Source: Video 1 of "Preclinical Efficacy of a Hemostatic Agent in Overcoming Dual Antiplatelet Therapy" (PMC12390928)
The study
The authors test a freeze-dried, platelet-derived hemostatic agent (FPH, particles of 1 to 5 µm) as a possible treatment for bleeding in patients on aspirin plus clopidogrel. They use mice on a NOD/SCID background whose von Willebrand factor carries the human A1 domain (VWF HA1). From earlier work, these mice have a bleeding tendency because their own platelets interact poorly with this domain in flowing blood.

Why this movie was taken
It is part of the basic description of FPH in living vessels, without patient platelets. FPH labelled with the fluorescent dye CFDA-SE circulates in an anaesthetised VWF HA1 mouse, and the cremaster muscle is filmed by intravital confocal fluorescence microscopy. The image is greyscale; brighter means more fluorescence. Two panels from the same animal: left, a vessel with intact endothelium; right, an arteriole injured with a pulsed laser. The dose, frame interval, scale and moment of injury are not given for this movie.

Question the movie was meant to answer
How do circulating FPH behave in an intact vessel and in a laser-injured arteriole, and what happens at the injury over time?

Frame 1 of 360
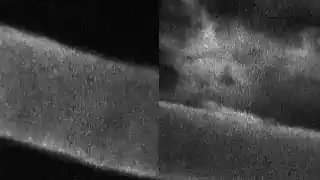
Two cremaster vessels are carrying labelled FPH in flowing blood, one lined by intact endothelium and the other an arteriole assigned to laser injury. Healthy endothelium normally keeps platelets off the wall by releasing nitric oxide and prostacyclin and by covering collagen. When it is breached, VWF binds the exposed matrix and catches platelets through GPIbα, then integrins and thrombin-driven fibrin consolidate the plug. In this mouse, the human A1 domain weakens capture of the mouse's own platelets, so the experiment asks whether human platelet-derived FPH can recognise the wound and accumulate there.

In the intact vessel, CFDA signal fills the lumen and stops sharply at the wall, so the label is contained, with no discrete adherent mass. Individual FPH are not resolved, probably because they move too fast. The brighter margins could reflect red cells pushing platelet-sized particles outward, as known for platelets, or less light absorption by haemoglobin there.

The arteriole also has a bright edge, with a slight bulge, but irregular fluorescence already lies in the tissue beside it. This may be labelled material that leaked through an earlier injury, though a neighbouring vessel or tissue background is possible. One frame cannot establish whether the laser has fired or whether FPH have adhered.

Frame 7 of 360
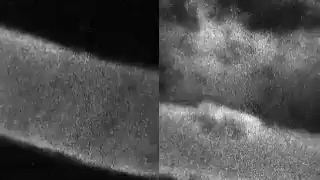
The arteriole now appears to hold a wall-attached plug at the injury. A bright patch keeps its place on the bulging wall through the opening frames despite flow, favouring FPH held there over FPH passing by. It then abruptly becomes brighter and thicker, and a mottled dark zone appears on its luminal side.

That zone excludes labelled blood, so it probably contains unlabelled material such as the mouse's own platelets, red cells or fibrin, with FPH concentrated nearer the wall. VWF–GPIbα capture would fit, but the CFDA signal cannot identify the bond.

The change occurs in a single step, while the arteriole lumen also brightens and the pattern in the adjacent tissue shifts. A time cut or refocus is therefore likely, and this is not a measured growth rate; a new laser pulse or more circulating FPH remains possible.

The intact vessel still carries label without a comparable adherent mass, suggesting that FPH retention depends on local damage.

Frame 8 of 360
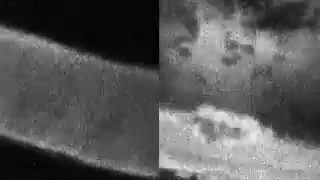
The plug stays at the injured wall, and its structure is now clearer: an unlabelled core of two or three dark pockets sits on the luminal side of the bright wall layer, with labelled material now bordering much of the core, including its blood-facing side. This refines my earlier picture of FPH mainly near the wall. The core holds its place against flow, so it is probably an attached aggregate of unlabelled mouse platelets, perhaps with fibrin or trapped red cells, and FPH may be joining its edges. Labelled plasma or blood flowing around it could produce a similar rim.

The whole arteriole lumen brightens further and narrows by about a fifth as both walls move inward, continuing the change that began in the previous frame, so the brighter plug cannot be read as FPH recruitment. A confocal slice sliding away from the vessel's midplane would do both, because it cuts a shorter chord under less light-absorbing blood; constriction is possible but would not by itself brighten the blood. The intact vessel does not brighten, which argues against a sudden systemic rise in FPH if the panels were recorded together. Dark patches also sharpen in the fluorescent tissue outside, possibly unlabelled cells or clot within leaked material.

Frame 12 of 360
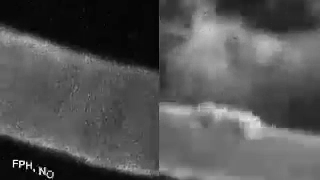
The injured wall keeps its label while the blood beside it loses much of its own, which is the best evidence so far that some FPH are retained there. The arteriole lumen stays bright at first, then over the last two frames it dims by more than a third and regains most of its calibre. The wall layer loses only about a tenth, and a compact clump at one end of the plug stays bright. Label merely passing in the blood should have faded with the lumen.

The blood-facing rim does fade with it, so my suggestion that FPH were joining that edge now looks weaker; much of the rim was probably labelled blood flowing past. The unlabelled core shrinks to one clear pocket. Some of it may have detached or shifted, but the dimmer lumen now nearly matches it, so lost contrast is at least as likely.

Calibre and brightness therefore reverse together, which fits the optical slice drifting back toward the vessel's midplane better than a passing pulse of label. The tissue dims less, so gain alone fits poorly. The intact vessel still shows no adherent mass.

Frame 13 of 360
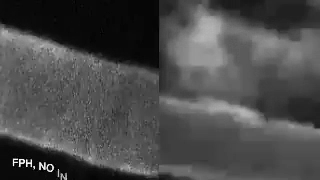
The injured wall still holds a band of label, so some FPH are probably retained there, but the case for a large unlabelled plug is not yet settled. The arteriole's blood dims again while the band along the bulge stays clearly brighter, thickest toward the same end where the compact clump sat. The band itself also dims and smooths out, so there is no sign of new FPH being added.

The last dark pocket is gone, and the lumen beneath the bulge is nearly uniform. A loosely held aggregate could have washed away, plausible where mouse platelets bind this VWF poorly, but no fragment is seen leaving. The arteriole is again wide and dim with a thin wall band, much as in the opening frames before any pocket showed. The optical slice has therefore probably returned to that depth, with the core lying outside it; the blocky, smoothed picture also hides detail, so the core should be treated as unproven.

The intact vessel still carries label with no adherent mass, so retention remains confined to the injured wall.

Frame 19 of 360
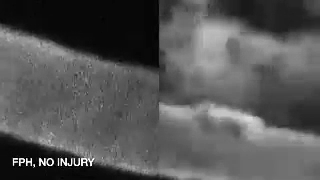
The injured wall probably carries a two-part plug after all: a layer of retained FPH with unlabelled material on its blood-facing side. The bright band holds its place and shape through most of the interval, as adherent FPH should in flow, and midway the whole scene closely matches the opening frames, with the same thin band over dim blood. Late on, the arteriole's blood abruptly brightens part of the way and dark pockets reappear under the same stretch of bulge, with label wrapping around their downslope end.

Washout of the pocket now looks less likely than an unlabelled mass, perhaps mouse platelets, fibrin or red cells, that shows only at some depths or when the surrounding blood is bright enough to outline it. A newly formed aggregate is possible, but the return to the same site favours persistence.

The band brightens together with the lumen, so this is not clear evidence of new FPH recruitment. Tissue moving through the focal plane fits the repeated, reversible change best, although a surge of label in this vessel alone cannot be excluded. The intact vessel shows neither the surge nor any adherent mass.

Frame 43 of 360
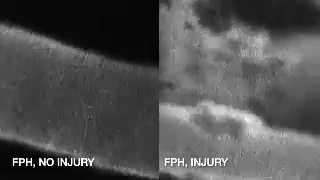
The injured arteriole keeps its two-part plug in place: a bright wall layer, probably retained FPH, over an unlabelled core that now stays visible throughout while labelled blood flows past. This strengthens the case for a real attached mass, probably mouse platelets, fibrin or trapped red cells, over a compression remnant. Its outline shifts a little, but neither part clearly grows, so FPH retention appears to be holding steady.

Outside the wall, the label first brightens, then starts to fade farther from the vessel while tissue just beyond the plug's downslope end gains signal. Dark pockets appear, move and merge within it. That favours leaked blood spreading through the tissue over my earlier alternatives of a neighbouring vessel or fixed background. Bleeding may be continuing, though no stream crosses the plug and the leak site could lie out of plane.

The intact vessel's lumen brightens slightly, then dims and widens a little without any mass forming. The arteriole does not dim with it, so a slice drifting toward the intact vessel's midplane fits better than FPH clearance. For one frame a few bright spots lie in line along the flow, probably passing FPH or small clusters, and none stays.

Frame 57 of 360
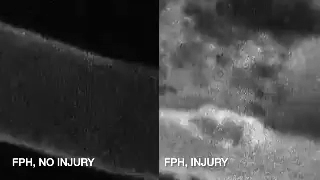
The plug persists, with label thickest at its downslope end. By the end of the interval label also borders much of the core's blood-facing side, and a bright strand crosses the unlabelled core. FPH could be adhering to VWF, fibrin or platelets there. However, the arteriole's blood brightens and its lumen narrows slightly in the same last step, as the picture sharpens, so a shifted optical slice explains the late rim at least as well and growth is not shown.

The clearer change lies outside the wall, where the leaked label thins by roughly a tenth overall, most of all in the tissue upslope of the plug, and unlabelled pockets spread through it. Leaked material is probably dispersing or being displaced faster than it is replaced, although bleaching of stationary label could contribute. No stream is seen escaping.

The intact vessel's lumen dims to about half while becoming slightly wider, and no mass forms. Flow would normally replenish bleached label, so bleaching is unlikely. Drift of the slice toward the vessel's midplane, where more blood absorbs the light, explains both changes better than a fall in circulating FPH.

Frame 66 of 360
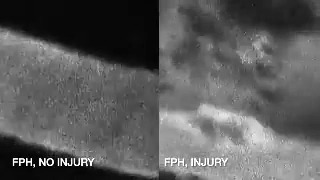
The intact vessel keeps its FPH in the blood, with no particles building up on the wall, even as its whole lumen brightens about threefold over this interval. This recovery argues further against bleaching or lasting FPH clearance. The lumen also becomes nearly a tenth narrower and its centre catches up with the margins, as expected if the tissue drifted and the optical slice moved nearer the vessel's surface, where less haemoglobin absorbs light.

The arteriole's blood first dims, then brightens by about two fifths in one step as its lumen narrows too. A new dose or wave of FPH could brighten both vessels, if they were filmed together, but it should not narrow them; shifting slices remain the better explanation.

The plug stays attached, its retained wall layer still bright over the unlabelled core. The label on the core's blood-facing side fades and returns with the blood, so my suggestion of FPH gain around the edges is weakened. The downslope end remains bright, possibly retained FPH, but it brightens with the blood and shows no clear net growth.

Outside the wall, the unlabelled pockets keep reshaping, consistent with unsettled leaked blood, but no escaping stream is visible.

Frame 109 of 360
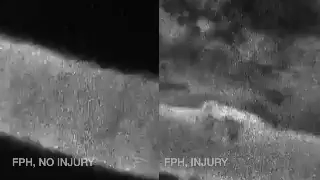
The injured wall holds its label when the blood beside it dims, again the best sign that some FPH are retained there. For most of the interval the two-part plug barely changes while the leaked label outside slowly fades. Then, between two sampled frames, the arteriole's blood darkens by about a third and the lumen widens, while a thinner wall band stays bright over a faint remnant of the unlabelled core.

The thick downslope end and the core's blood-facing rim fade with the blood, so my view of that end as retained FPH looks weaker; much of it may have been labelled blood. Part of the plug could have embolised, but no fragment is seen leaving. Darker blood, wider lumen and a changed pattern of leaked material in one step are better explained by the slice moving toward the vessel's midplane.

The intact vessel dims, then brightens as it slowly narrows, again as a drifting slice would. Early in the interval bright spots appear in evenly spaced rows along its axis, in single frames. They are most simply one FPH or small cluster caught several times while crossing the field, and the wide gaps suggest fast midstream flow. None settles on the wall.

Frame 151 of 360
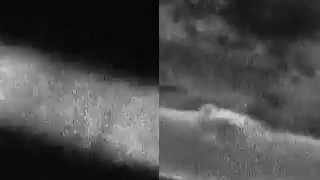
The plug is still attached to the injured wall, with no clear net gain or loss of FPH. The bright wall layer keeps its position on the bulge while blood flows past. The unlabelled core becomes distinct again beneath it, then fades into smoother, slightly dimmer blood late in the interval. Its return at the same site weakens the idea that part of it had embolised at the last step, and its fading probably reflects lost contrast, although partial loss cannot be excluded. The injured tissue jerks and returns about every four frames, probably with breathing or pulse, so it does move through the focus. The intact vessel shows no such rhythm, so the two panels may be separate recordings.

The intact vessel stays open with no lasting wall deposit. Two closely spaced rows of bright spots run parallel to its wall for single frames, probably FPH or clusters carried in the slower near-wall flow. The lumen brightens as it gradually narrows, then abruptly looks much narrower at the end, with both edges blurred. The vessel is therefore probably moving out of the focal plane, since vasoconstriction alone should leave sharp walls.

Leaked label outside the arteriole stays patchy, with no visible escaping stream, so whether the plug has sealed the leak remains unknown.

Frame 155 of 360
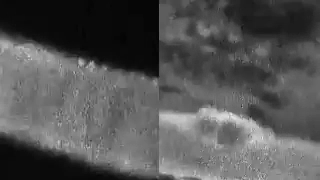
The plug is still in place on the injured wall, and its unlabelled core, which had faded into the blood, is outlined again as two pockets beneath the bulge. The core starts to reappear just before the final step, as the surrounding blood brightens, then sharpens. Its return to the same site supports lost contrast over washout. The wall layer and downslope end look much thicker, but the lumen brightens too and the leaked material outside rearranges, so this is not clear FPH recruitment.

The intact vessel blurs and narrows further while its centre stays bright, then regains its full width, sharper walls and brighter margins in one step as the blood dims. Relaxing smooth muscle would widen it but not restore edge sharpness, so the narrowing was probably a slice near the vessel's upper or lower surface, and the recovery a refocus. A few bright specks now sit at its wall, possibly FPH touching the endothelium, or creeping past in the slow layer beside it; one frame cannot show adhesion.

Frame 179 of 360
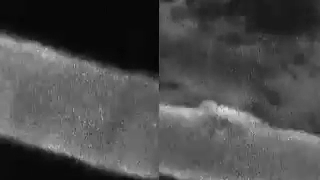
The plug keeps its layered form for most of this interval: a bright wall layer of probably retained FPH over the unlabelled core, whose two pockets blend into one broader pocket. Then, within one sampled step, the core shrinks to a faint trace and the thick downslope end thins away. The arteriole's blood dims and its lumen widens at the same time, while a narrow wall band, with a small rounded knob at its upslope end, stays bright. That band is the most reliable sign of held FPH.

Embolisation of the looser, blood-facing part is possible, since mouse platelets anchor poorly to this VWF, but no fragment is seen leaving. The leaked material outside the wall also becomes smoother in that step, and much the same change was seen around frame 109, so a slice moving toward the midplane is more likely. These returns should not be counted as separate cycles of plug growth and loss.

In the intact vessel, the specks at the wall are gone by the next sampled frame, so they were not stable FPH adhesion. Midway, a row of large, evenly spaced bright spots runs just inside one wall for a single frame, probably one FPH cluster caught repeatedly as flow carries it past without sticking. The lumen dims, then gradually brightens as it narrows, and still no deposit forms.

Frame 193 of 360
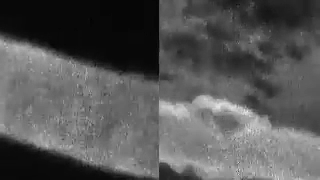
The layered plug comes back into view on the injured wall, this time through visible intermediate stages. The unlabelled core first spreads as a faint strip beneath the bright wall layer, darkens before the blood brightens much, then quickly resolves into two pockets as the knob and downslope end thicken. A gradual focus change fits, and so would real accumulation of unlabelled platelets, fibrin or trapped red cells with FPH at the margins.

Tissue movement is probably contributing: the arteriole's two walls shift the same way, which also argues against constriction, and the leaked material outside regains its sharp dark pockets. The blood brightens too, so the thicker label still cannot be counted as new FPH. The wall layer's persistence throughout remains the firmest evidence of retention.

The intact vessel brightens slightly but gathers no FPH on its wall. In one late frame another evenly spaced row of bright spots lies between its wall and axis, most simply one labelled particle or cluster swept through the field.

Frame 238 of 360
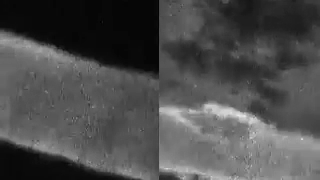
The plug remains anchored and its blood-facing side is being remodelled, or is being seen at a new depth. The wall layer stays bright while the knob flattens and the core's two pockets merge. Late on, a bright strand leaves the wall at the upslope end and lengthens along the core's blood-facing edge. The blood is no brighter then, so passing label explains the strand poorly. FPH held on platelets, fibrin or VWF there would fit, perhaps drawn out by flow, although the flow direction is unclear.

The core turns greyer and loses its outline as the strand extends, so FPH or labelled plasma may be entering it. However, both arteriole walls shift together, and the strand blurs out during the tissue's rhythmic jerks, so a different slice through the same plug could also explain this; net growth remains unproven.

The intact vessel first brightens and narrows slightly, then within one or two frames loses nearly half its brightness and regains full calibre with sharper edges, partly rebrightening a few frames later. That is a refocus toward the midplane rather than FPH loss or dilation. A row of bright spots later crosses nearer mid-vessel in one frame, again probably passing FPH, and the wall still gathers none. The leaked material changes less than before, but that does not establish a seal.

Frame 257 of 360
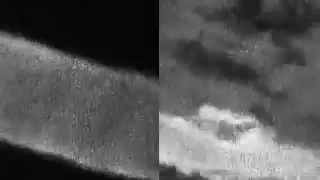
The plug stays anchored, but the injured wall shows no lasting gain of FPH. The strand along the core's blood-facing edge broadens and fades within a few frames as the core rounds into one pocket, so my suggestion of remodelling there is weakened; FPH firmly held in the plug should have persisted.

The arteriole's blood then dims until the core almost vanishes, leaving the thinner wall layer, and abruptly brightens with the pocket, knob and thick downslope end back in view. The brighter lumen is also about a third narrower, both walls having moved inward upslope of the plug. Injury-induced constriction is possible, but an optical slice moving away from the vessel's midplane would explain the brightness, calibre and returning core together. If so, the core probably lies off the midplane, and its disappearances are not embolisation.

The leaked material rearranges in the same step, as a shifted slice would predict. In the intact vessel a row of bright spots hugs one wall in a single frame and is gone in the next, so even FPH passing next to healthy endothelium did not stay; no deposit forms.

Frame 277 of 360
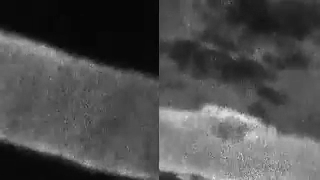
The injured wall keeps its FPH while the arteriole's blood changes around it, again separating retained label from passing label. The blood brightens and the lumen narrows for a few more frames, then the blood steadily dims by about a third as the lumen widens. The wall layer stays bright over the bulge, though its knob flattens. The thick downslope end fades almost to the level of the blood, so most of it was probably labelled blood rather than bound FPH.

Upslope of the plug, the inward-shifted lumen edge lingers briefly as a bright strand while label fills the space out to the vessel wall. Dilation could do this, but the simultaneous dimming and the broader, greyer core better fit an optical slice drifting back toward the midplane. This gradual return weakens the constriction reading from my last note. The unlabelled core persists throughout, so there is no sign of embolisation.

Pockets in the leaked material darken and reshape, with no visible escaping stream. In the intact vessel FPH remain in the blood; a momentary fleck in midstream, another two frames later and then a widely spaced row of spots are probably FPH or clusters carried past, and none leaves a deposit.

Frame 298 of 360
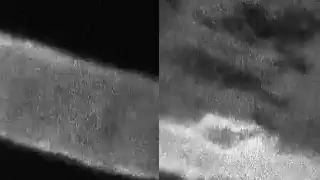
The plug stays attached to the injured arteriole, but its looser edges do not hold label for long. Through most of the interval the wall layer and its knob stay bright. A compact clump at the downslope end brightens as the blood does, then fades in one step when the blood dims by about a quarter and the lumen widens. Briefly held FPH are possible, but a focus shift fits the joint change better, and stable recruitment would not look like this.

The arteriole's blood then brightens abruptly until it nearly matches the wall layer, outlining the unlabelled core on its blood-facing side too. That rim merges with the lumen, so it is probably labelled blood rather than newly bound FPH. The injured wall also shifts inward while the far wall moves less, and the leaked material's pockets merge into oblique bands. This resembles the change around frame 257, so a shifted optical slice is likelier than constriction, though constriction remains possible. The core's return argues against embolisation.

The intact vessel stays open with label in its blood and no wall deposit.

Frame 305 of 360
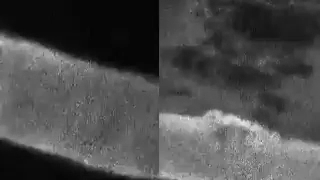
The plug stays attached while the view probably passes through it at different depths, so its changes here need not mean growth or loss. The arteriole's blood first brightens further as its lumen narrows and ends bluntly just past the plug, where label rings a smaller unlabelled core. The sequence then reverses: the lumen widens and dims, the core broadens and fades, and a wall band with its knob remains bright.

Constriction, relaxation and loss of the core would not readily reverse together, whereas a slice moving toward the vessel's edge and back would link them. The ring suggests an unlabelled core off the midplane beneath retained FPH, although labelled blood may form its luminal side.

The visible intermediates show one continuous sweep rather than separate clips. The leaked material's pockets vanish and return in the same sweep, so their reshaping is weaker evidence of continuing bleeding than I suggested. The intact vessel changes little and gathers no FPH on its wall.

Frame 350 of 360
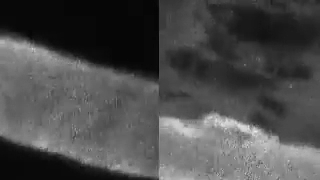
The injured arteriole keeps its plug, and again the wall-attached FPH outlast the changes in the blood. The wall layer and its knob stay bright throughout, whereas the unlabelled core returns sharply as the blood brightens, holds its place for much of the interval, then becomes faint and broad as the blood dims. Label interrupts the narrow link between the core's two pockets. This could be FPH within the aggregate, but a slightly different slice would look the same.

Embolisation of the core remains possible at the end, but no fragment is seen leaving, and the core has returned from similar fading before. A bright strand also bends from the wall into the lumen upslope of the knob. As at the earlier gradual fade, it is more likely a shifting lumen edge than newly tethered FPH.

The intact vessel brightens and narrows slightly late on, as a small focus drift would make it, and gathers no FPH on its wall. Just before the end, several bright spots line up along the flow and are gone in the next frame, probably passing FPH or a small cluster. So far, the movie supports injury-restricted retention, without showing progressive plug growth. The leaked label outside the arteriole is now less than half as bright as at its early peak, which suggests little fresh leakage but does not prove a seal.

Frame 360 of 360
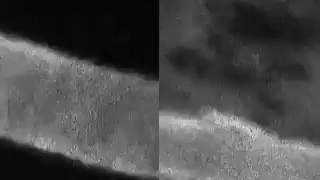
The wall-attached FPH remain on the injured arteriole to the end, while the unlabelled core beneath them has faded almost into the blood. The core becomes fainter gradually and no fragment leaves, so lost contrast still fits better than embolisation. In the last frame the wall layer dims by under a tenth and smooths, and the leaked material blurs. The same dimming and blur came and went a few frames earlier with the tissue's rhythmic jerk, so this is motion rather than FPH release. The upslope strand straightens alongside the wall, and such easy reshaping supports a lumen edge over tethered FPH.

The intact vessel's margins sharpen and brighten without a discrete mass, so this is not evidence of FPH adhering to endothelium.

Overall, FPH circulate past intact endothelium without lasting deposition, and some are probably held at the laser injury. Exposed matrix, VWF or fibrin could anchor them, but the movie does not identify the bond, resolve plug growth or show that bleeding stops.

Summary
After vessel injury, exposed matrix, VWF and fibrin can capture platelets or platelet-like particles, while intact endothelium normally resists adhesion. In this mouse, the human A1 domain weakens capture of the animal's own platelets. FPH label fills the intact vessel from frame 1 to 360 without a lasting deposit. Single-frame rows of evenly spaced bright spots (frames 74, 114, 128, 168, 189, 246, 275) are most simply FPH or small clusters caught repeatedly as flow carries them past. Their spacing tends to widen toward the axis, as faster midstream flow would give. The lumen looks narrower whenever it is brighter, and abruptly regains its width while dimming at 155 and 209, fitting changing optical depth and refocusing rather than constriction or dosing.

The arteriole already has fluorescent material outside its wall at frame 1, so injury and leakage may precede the movie. By frame 7, label marks a bulging wall deposit with an unlabelled core, clear again at frame 19. The wall layer persists to frame 360, including when the blood dims (frames 12, 109, 277). The core, knob and downslope clump repeatedly fade and return (12–19, 151–155, 179–193, 298–350) as blood brightness and apparent calibre change in opposite directions. A moving optical slice explains these reversals better than repeated growth and embolisation. Frame numbers give order only, since the frame interval is unknown.

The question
Partly answered. FPH circulate through the intact vessel without stable deposition; specks at its wall at frame 155 are soon gone, and a row hugging the wall at 246 lasts one frame. At the injured arteriole, some FPH are probably retained, because the wall band outlasts fading of the blood (frames 12–13, 109, 277) and remains at 360. The intact vessel also has bright margins, so edge brightness alone is not adhesion; the localised, persistent bulge is stronger evidence. Over time the movie shows persistence, but not measurable accumulation: brighter plugs at frames 19 and 257 coincide with brighter blood, and in similarly wide, dim views the wall band is no brighter at 255 than at 113. It lacks a clear pre-injury baseline, an injured vessel without FPH, and evidence of sealing. Rhythmic jerks in the arteriole alone suggest the panels may not be simultaneous.

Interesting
1. An unlabelled core lies beneath or beside the labelled layer (frames 19, 257) and is clearest in bright, narrow views, so it probably sits off the vessel's midplane. It could be mouse platelets, fibrin or trapped red cells, suggesting that FPH and native clot occupy separate zones. Confidence is moderate that it is real, low on its identity. Test with anti-mouse platelet, fibrin and red-cell labels in confocal z-stacks.

2. Label outside the arteriole peaks near frames 25–30 and falls to less than half by 360, although blood at the end is as bright as then or brighter. Gain alone cannot explain this. Fresh leakage may have slowed while the material dispersed; bleaching of stationary label could contribute, but the wall band does not fade with it. Depth drift remains possible. Confidence is low to moderate. Inject a second-colour plasma tracer after plug formation and measure new extravasation at fixed focus.

3. The wall layer outlasts the knob, downslope clump and blood-facing rim. FPH might anchor more firmly to exposed matrix than to the plug surface, although those edges may be labelled blood. Confidence is low. Track single FPH in fast volumetric imaging, with GPIbα, integrin αIIbβ3 or fibrin formation blocked separately.

